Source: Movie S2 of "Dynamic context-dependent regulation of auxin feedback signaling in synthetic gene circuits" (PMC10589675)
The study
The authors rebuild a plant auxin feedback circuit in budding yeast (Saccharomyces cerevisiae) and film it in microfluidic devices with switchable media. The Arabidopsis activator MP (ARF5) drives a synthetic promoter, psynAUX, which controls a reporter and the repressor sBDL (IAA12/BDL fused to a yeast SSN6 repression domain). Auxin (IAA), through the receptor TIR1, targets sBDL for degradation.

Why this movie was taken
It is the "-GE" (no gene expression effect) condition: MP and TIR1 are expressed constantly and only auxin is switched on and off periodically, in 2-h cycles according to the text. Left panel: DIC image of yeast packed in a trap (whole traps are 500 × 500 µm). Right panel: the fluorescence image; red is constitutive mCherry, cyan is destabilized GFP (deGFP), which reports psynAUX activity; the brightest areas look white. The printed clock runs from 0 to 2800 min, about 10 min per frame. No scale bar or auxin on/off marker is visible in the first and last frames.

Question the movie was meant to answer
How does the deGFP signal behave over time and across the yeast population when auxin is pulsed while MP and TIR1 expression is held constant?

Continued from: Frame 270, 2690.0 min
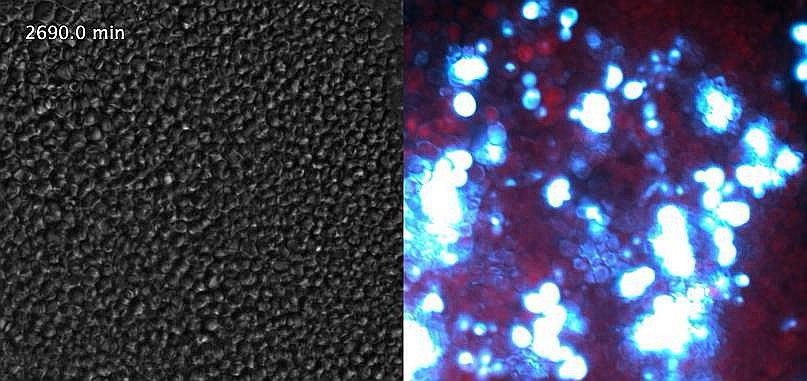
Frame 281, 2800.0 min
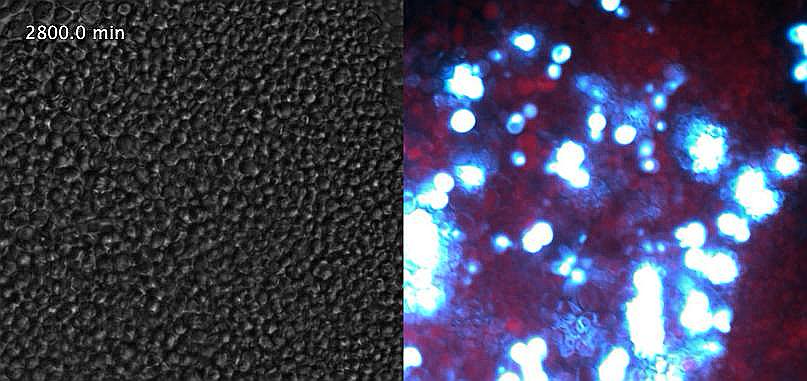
The trap turns down again as a whole while one upstream field switches on slowly. From about 2700 min unsaturated cells lose deGFP contrast on average, and nearly as many fade as brighten; the rosette stops rising and stays level, and a few mid-trap cells fade. Against this trend, dim cells around and between two saturated upstream cells gain deGFP from about 2740 min, forming a textured patch with several intermediate foci by 2800 min. Faint patches also appear below the saturated clump and in the mid-trap. One of the two saturated cells has a smaller, dimmer neighbour, possibly a daughter with less deGFP. Growth expels most of the large downstream mass.

This completes a series of collective rises, at roughly 0-230, 370-500, 660-900, 1010-1320, 1420-1650, 1860-2160 and 2380-2700 min, separated by pauses or falls. Their peaks are 5-9 h apart and shared across the trap, so cells do respond together, but not at the nominal 2-h cycle, where no swing stands out. Either the cells average the fast pulses and a slower influence dominates, or the medium changed more slowly than stated; the missing auxin marker leaves this open. On top of the shared rhythm, persistent local differences set how bright each lineage becomes.

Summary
These yeast carry a self-restraining plant circuit: MP drives psynAUX, which makes short-lived deGFP and the repressor sBDL, while auxin and TIR1 remove sBDL. Two patterns are superimposed over 2800 min. Cells differ sharply: most show mainly mCherry, suggesting repressed psynAUX, while a minority make saturating deGFP in local groups. On top of this, unsaturated cells across the trap brighten together in successive rises (about 0-230, 370-500, 660-900, 1010-1320, 1420-1650, 1860-2160 and 2380-2700 min), separated by pauses in which nearly as many fade as brighten. Fields of dim cells joining the active state (830-900, 1060-1170 and 1940-2080 min) fall within these rises. The packed layer doubles only about every seven hours, so such gains are mostly recruitment, not division. Fading also occurred: a flank group from about 910 min, and a saturated cell from about 1820 min. Growth kept pushing active masses out of the trap, and new groups replaced them upstream.

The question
With MP and TIR1 expression constant, deGFP was strongly heterogeneous and clustered, yet its changes were partly synchronous. Cells followed as they moved rose and paused together in all four quarters of the trap, with peaks 5-9 h apart; about 70-77% of unsaturated cells brightened over 50 min during the main rises, against 52-60% in most pauses. mCherry did not follow, which argues against a focus artefact. No rhythm stood out at the nominal 2-h cycle; a shared 2-h swing of about 5% in unsaturated cells would have been detectable. The movie therefore shows collective slow dynamics with large cell-to-cell differences. It cannot show that auxin causes them, because there is no auxin marker or constant-auxin comparison, and saturation hides the brightest cells. The +GE movie also shows slow collective waves, roughly 350-450 min apart, so the slow rhythm is not unique to this condition.

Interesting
First, what sets the slow rhythm? A slowly changing medium, nutrients or temperature, or delayed feedback through sBDL brought into step by auxin, are all possible. TIR1-dependent depletion in yeast can be largely complete within 30 min [PMC6587778], so sBDL removal itself need not be slow. I am confident of the shared waves, not of their cause. A tracer dye logging the medium, constant-auxin and no-auxin traps, and deGFP on an MP-independent promoter would separate these.

Second, active states persist in local groups, and neighbours answer the same wave unequally. This could mean heritable MP/sBDL balance, gene copy differences or chromatin state. Strong TIR1 expression can also deplete targets without auxin [PMC6587778], so unequal TIR1 could keep some cells active in either phase. Lineage tracking at lower exposure with tagged MP, TIR1 and sBDL would test this; mixing two marked strains would separate ancestry from local environment.

Third, some saturated cells stayed bright for hours with few bright progeny, notably the large round cell (about 1100-1670 min). Slow division may concentrate deGFP, strong expression may slow growth, or daughters may re-silence. I am moderately sure of the pattern, not the direction. Single-cell tracking with a bud-neck marker, and an MP-independent deGFP control, would test this.

